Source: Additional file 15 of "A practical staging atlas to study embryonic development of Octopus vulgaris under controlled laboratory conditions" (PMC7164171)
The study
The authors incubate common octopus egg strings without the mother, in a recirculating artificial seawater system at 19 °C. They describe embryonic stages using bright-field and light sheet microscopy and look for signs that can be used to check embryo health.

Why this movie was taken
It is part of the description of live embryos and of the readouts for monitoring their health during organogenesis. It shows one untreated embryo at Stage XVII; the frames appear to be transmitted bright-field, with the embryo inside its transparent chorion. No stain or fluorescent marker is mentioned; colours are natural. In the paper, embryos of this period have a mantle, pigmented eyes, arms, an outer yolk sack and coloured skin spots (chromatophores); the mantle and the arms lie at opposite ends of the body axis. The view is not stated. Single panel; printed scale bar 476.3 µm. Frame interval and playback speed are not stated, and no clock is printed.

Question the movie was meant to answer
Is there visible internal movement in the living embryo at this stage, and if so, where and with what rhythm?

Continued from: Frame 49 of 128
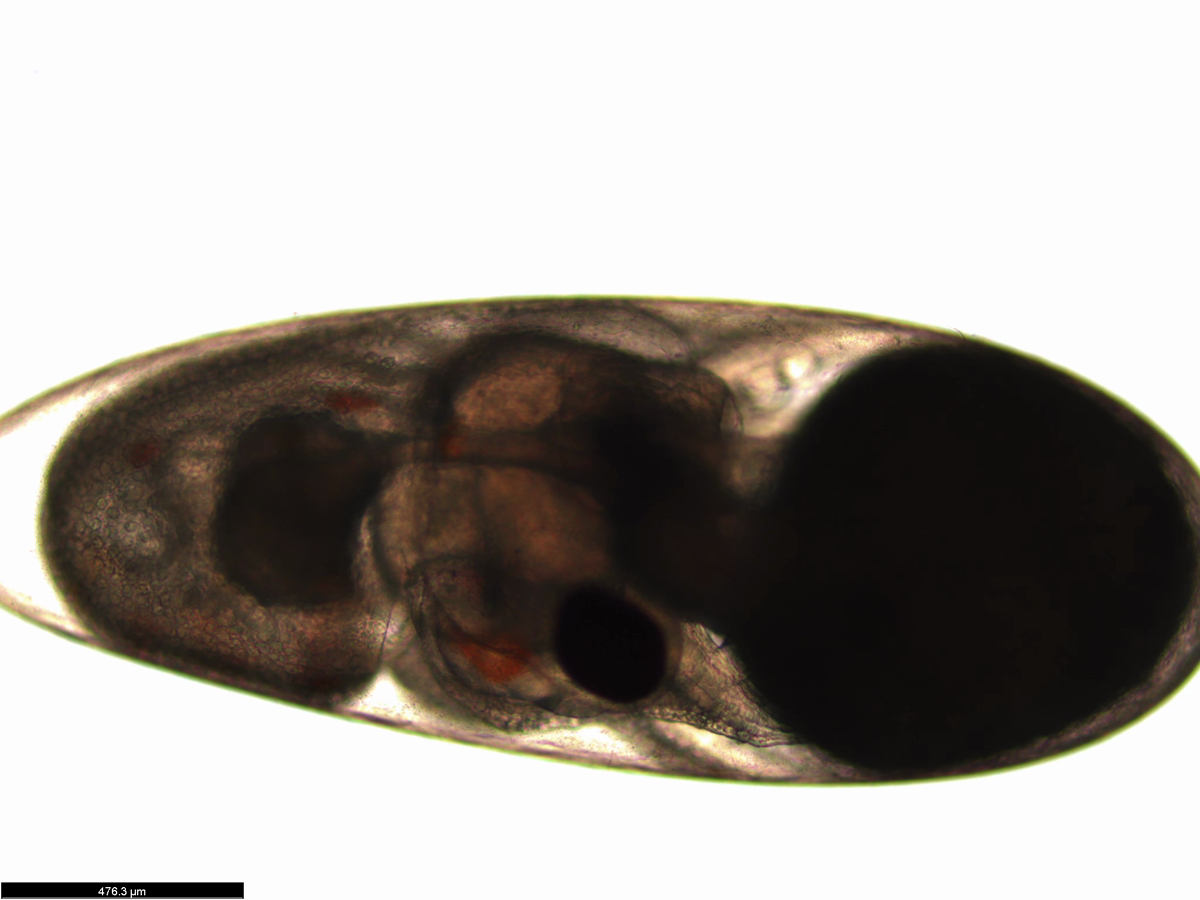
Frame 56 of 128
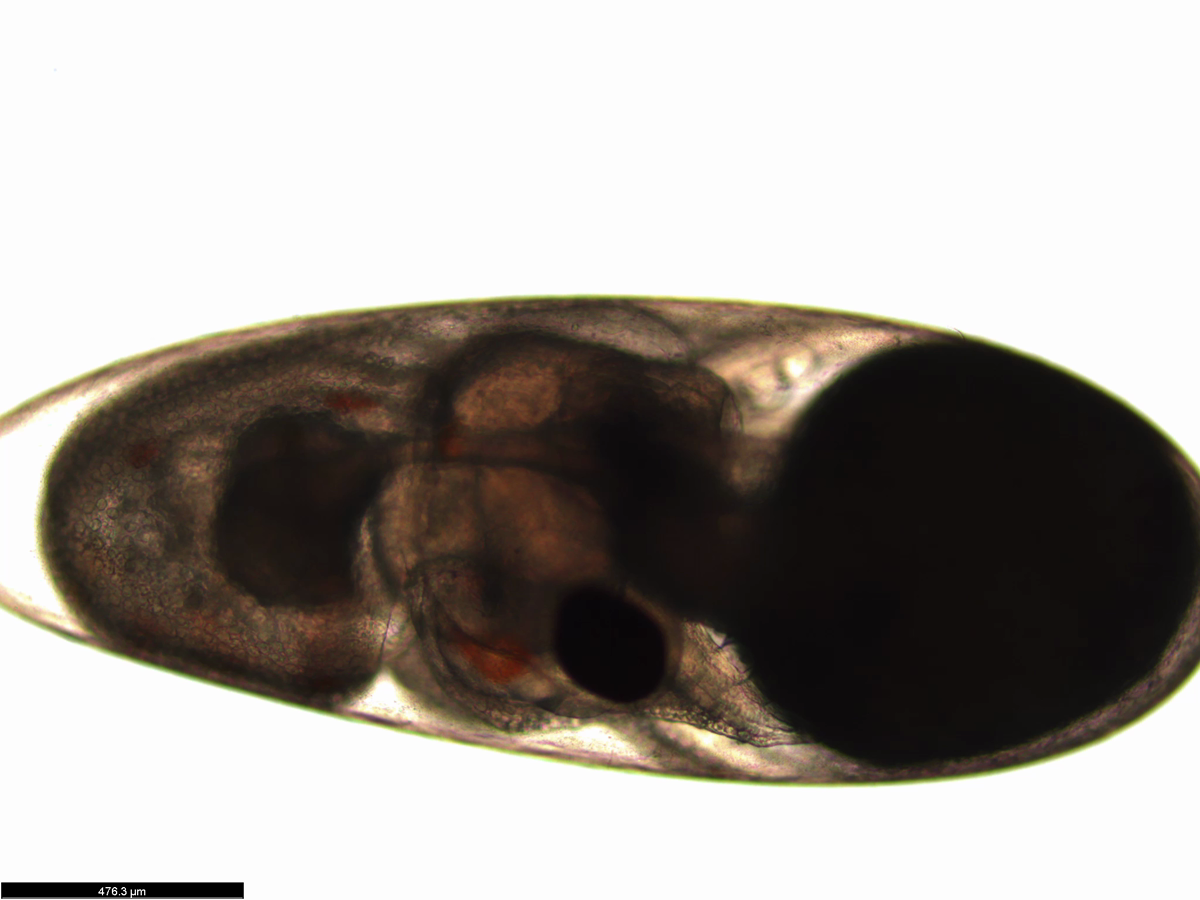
The outer yolk sac keeps shifting its contents away from the eye-side flank and now into its far end, starting on the side opposite the eye. The eye-side margin pulls farther from the chorion and uncovers more of the neighbouring arm. The opposite half of the far end closes its gap, and the flank there lies close along the chorion, while the eye-side half stays open. The headward position is therefore being undone, while the eye and mantle stay still. The envelope is probably tightening on the eye side, with yolk moving into slack elsewhere. A return toward the far end makes one-way settling less likely, but the sac could still be rocking on its neck.

The presumed heart is still slow, filling again about six frames after its frame-48 peak: its pale chamber is weak at 50–52, outlined at 53, bright at 54–55 and patchy at 56. Beating thus continues throughout the slow yolk shift. The small dark spot beside the inner yolk sac is clear again at 56 as the chamber fades, as in earlier beats. The mantle wall makes no visible stroke.

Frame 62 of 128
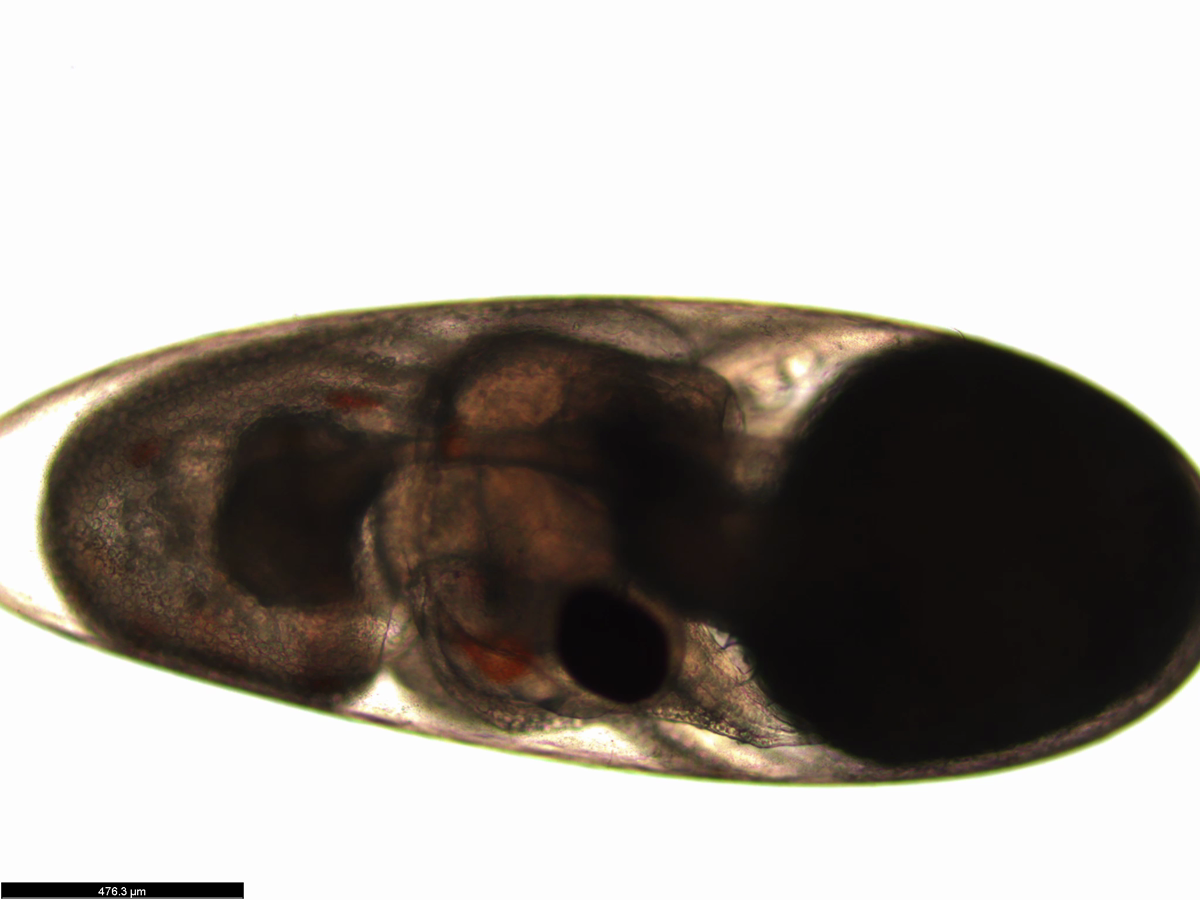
The outer yolk sac keeps sending its contents gently toward the far end, and its shape is returning to one seen early in the movie. On the flank away from the eye, the shoulder next to the arm crown loses its sharp edge again and draws back slightly, with a thin translucent rim, probably the envelope, showing over the yolk, while the far end presses closer to the chorion. This resembles the change around frame 7, so the envelope may be starting a second slow contraction near the arms. If so, one cycle lasts roughly fifty-five frames, or about ten presumed heartbeats, but a single near-repeat does not prove a rhythm, and rocking about the neck remains possible.

The presumed heart quickens a little: its pale chamber is faint at 57–58, bright and rounded at 59–60, and faded by 62, five to six frames after the previous peak. The small dark spot beside the inner yolk sac is clear at 61–62 as the chamber fades, so it keeps step with the beat. The mantle wall makes no visible stroke.

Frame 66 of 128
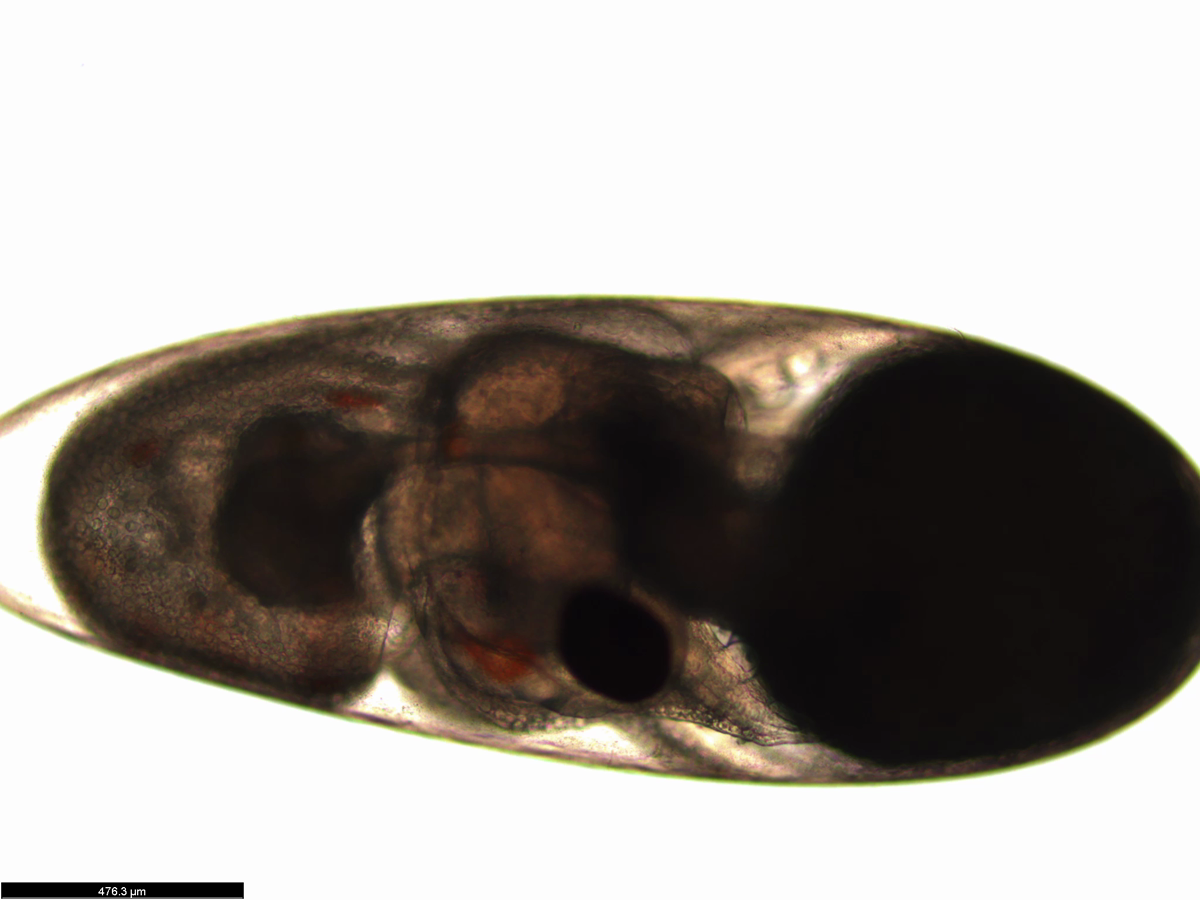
The presumed heart fills on schedule again. Its pale chamber in the posterior mantle is faint at frames 62–63, bright at 64, brightest at 65, and dimmer by 66, about five frames after the 59–60 peak. The small dark spot beside the inner yolk sac is faint when the chamber is full at 65 and clear again at 66 as it dims, the phase it has kept since the first beats. A branchial heart or vessel working in alternation with the main pump would do this; in another octopus, paired branchial hearts beat out of step at Stage XV (PMC6899024). Tissue pushed aside by each filling could look alike.

The outer yolk sac continues the slow change begun before 62. On the flank away from the eye, yolk withdraws slightly more from the arm-facing shoulder, and the translucent rim, probably envelope, widens over it. This smooth retreat during one full presumed heartbeat again suggests a separate slow contraction, though rocking remains possible. The mantle wall makes no visible stroke.

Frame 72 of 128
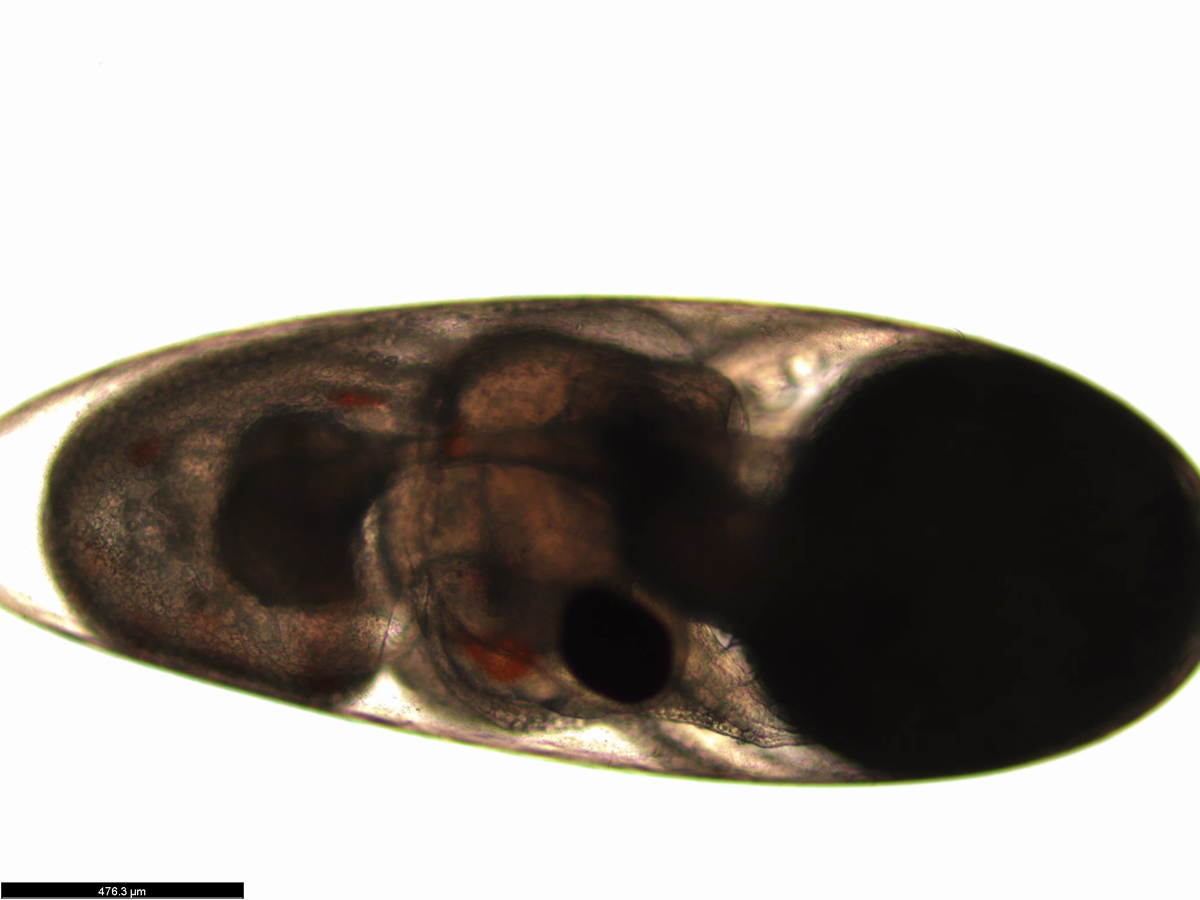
The outer yolk sac now sends its contents toward the eye-side flank, repeating the crosswise shift seen around frames 11–17. The gap under the chorion on that flank closes gradually, while yolk draws back on the opposite flank and the eye is drawn a few micrometres toward the sac. The same order as before, first retreat at the far shoulder and then filling on the eye side, about fifty-five frames later, strengthens the case for a slow, recurring contraction travelling through the envelope. It is still only a second pass, and rocking about the neck could follow the same path.

The presumed heart is back to its faster pace: its pale chamber is faint at 67–68, bright at 69–70 and patchy by 72, just under five frames after the frame-65 peak. It beat as fast near frames 17–21, at the same point of the yolk shift, so the rate may follow the slow cycle. The small dark spot beside the inner yolk sac is distinct again at 72 as the chamber dims. The mantle wall makes no visible stroke.

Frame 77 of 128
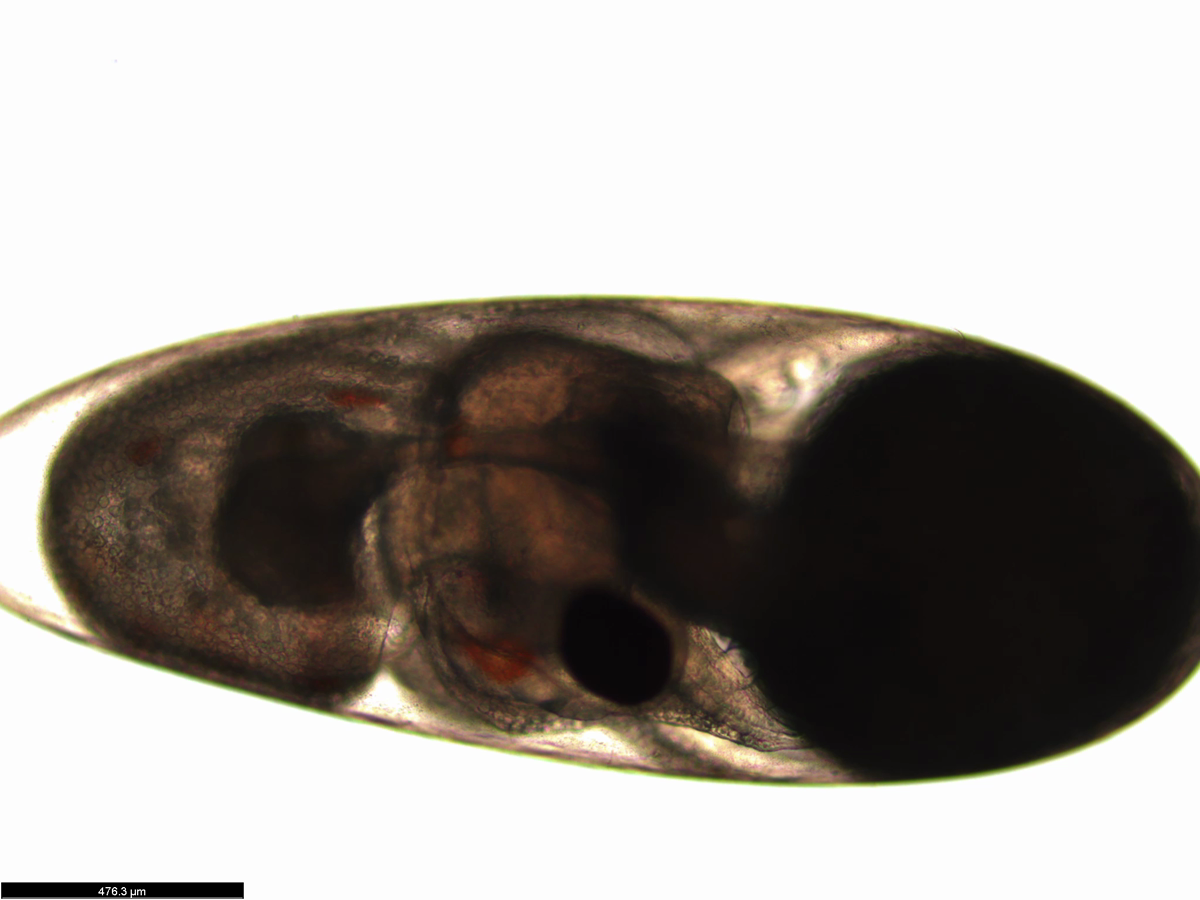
The outer yolk sac is beginning to shift away from its far end, probably repeating the reversal seen by frame 33. Yolk withdraws from the chorion at the far end on the flank away from the eye, opening a narrow gap, while the eye-side margin stays close to the chorion and edges slightly over the arm base. The head and eye hold still, so the sac itself is moving. The same phase following a similar crosswise shift about fifty frames later supports a recurring slow contraction in the envelope, though the displacement is still small and rocking on the neck remains possible.

The presumed heart fills once more: its pale chamber is brightest at 74, still rounded and rimmed at 75, and fades by 76–77, between four and five frames after its last peak. The small dark spot beside the inner yolk sac is clear again at 76–77 as the chamber dims, in step with earlier beats. The mantle makes no visible ventilatory stroke, and the chromatophores stay steady.

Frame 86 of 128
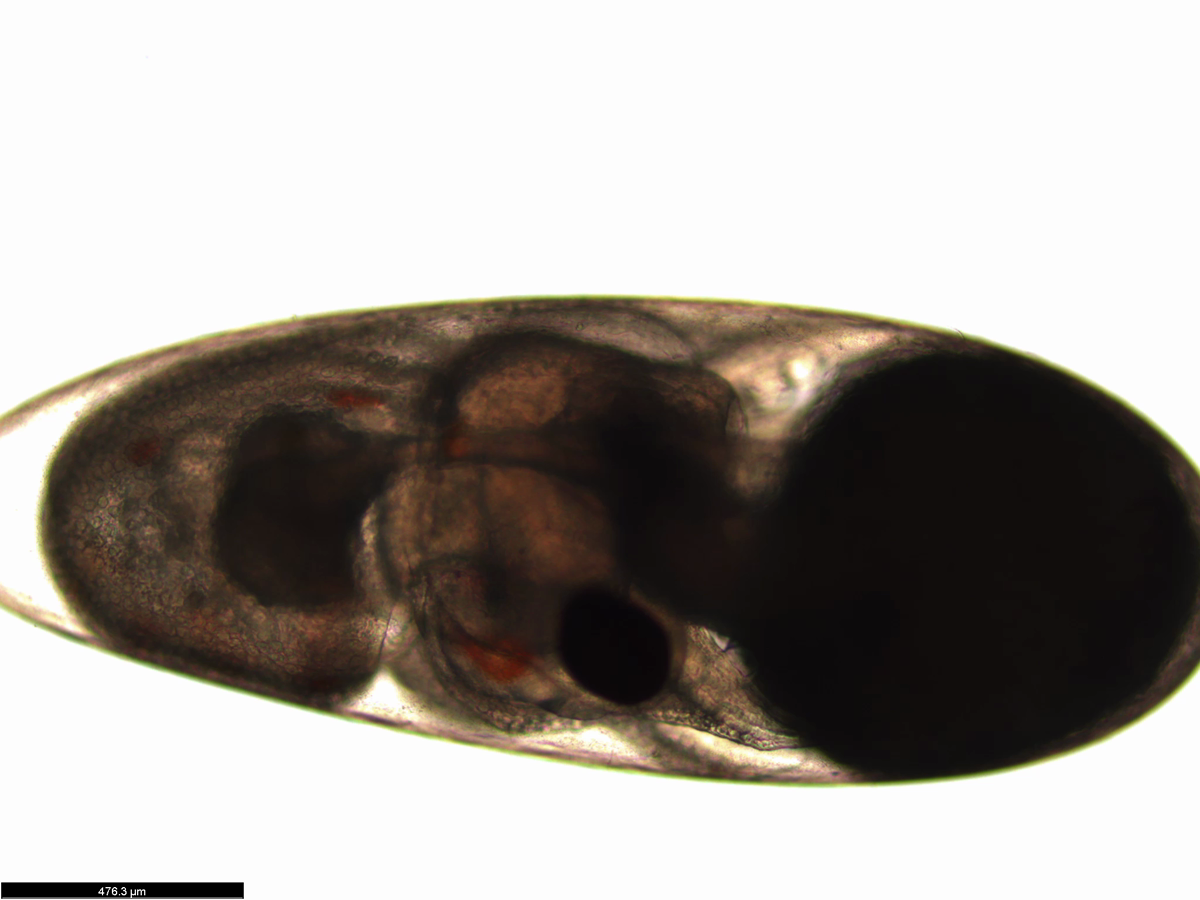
The outer yolk sac now completes the headward reversal that was only starting at frame 77. Its far end draws back from the chorion, leaving a translucent crescent by 85–86, while the eye-side shoulder slides farther over the arm base. The eye, head and mantle stay almost still. The sac was in this state around frame 33, so the sequence has recurred after roughly fifty frames, or about ten presumed heartbeats. Since frame 56 the retreat has passed in order from the shoulder opposite the eye, along that flank, to the far end. Such a sequence favours a contraction travelling around the envelope over simple side-to-side rocking, and it probably stirs blood over the yolk, though no flow is visible and a circling tilt about the neck could trace the same path.

The presumed heart fills twice in this time: its pale chamber is bright and rounded at 79, faint by 81, bright at 83–84 and faded by 86. The small dark spot beside the inner yolk sac is distinct at 80–82 and again at 85–86, after each filling. The mantle makes no visible ventilatory stroke.

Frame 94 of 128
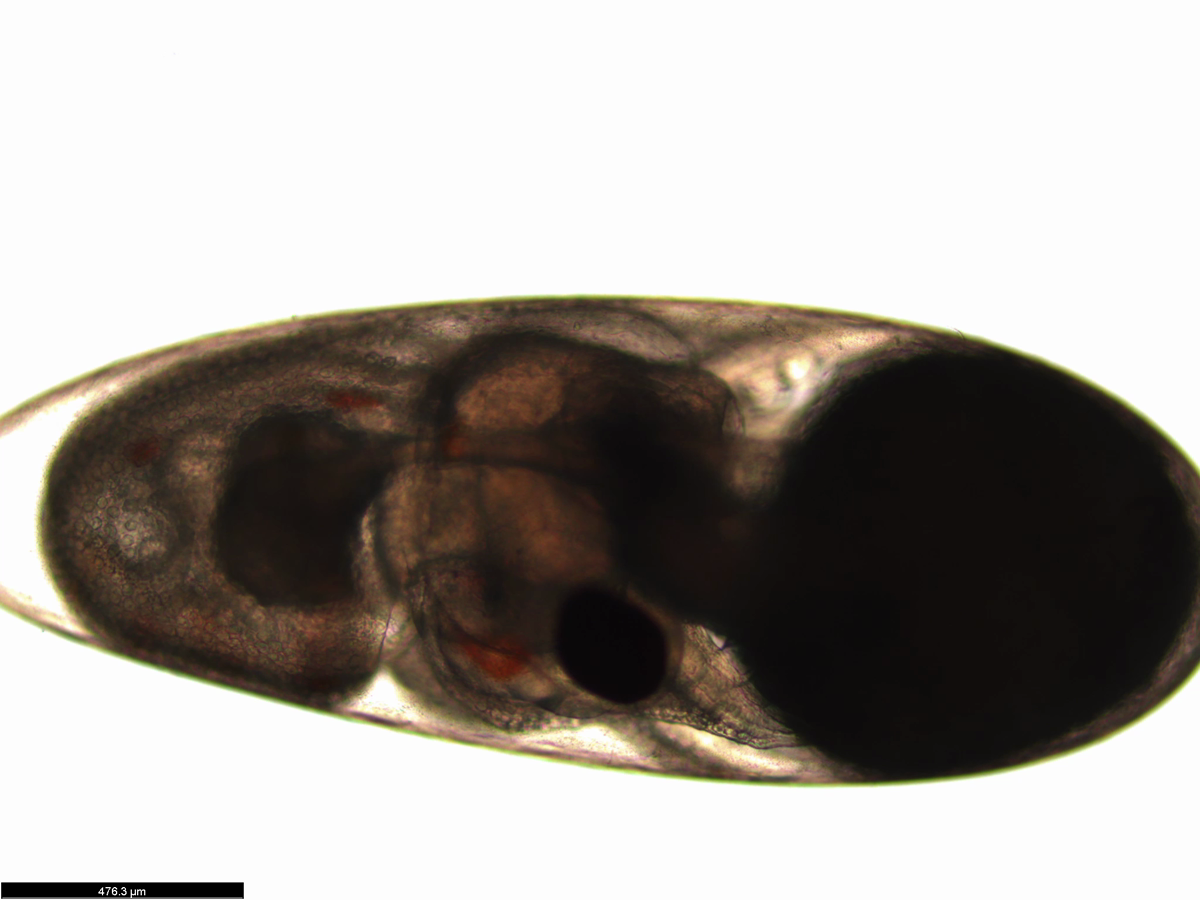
The outer yolk sac is pausing in its headward position while the presumed heart keeps pumping. Its far end stays off the chorion and its eye-side shoulder still overlaps the arm base, with yolk closing only a little more of the cleft behind the eye. The sac made the same pause around frames 33–41, so hold as well as reversal has now recurred after about fifty frames. The head again eases about 5 µm back toward the mantle, as it did in the first pause. The envelope is probably resting or holding tension between slow contractions, although a sac rocking on its neck could also linger at one extreme.

The pale mantle chamber is faint at 86–87, bright and rimmed at 89, dim by 91, outlined again at 93 and bright at 94, the last interval stretching to between five and six frames. Two fillings with almost no yolk movement again point to separate drivers. The small dark spot, distinct when the chamber was faint at 86, is indistinct when it is full at 94, which fits linked phases but does not prove a second pump. The mantle makes no visible ventilatory stroke.

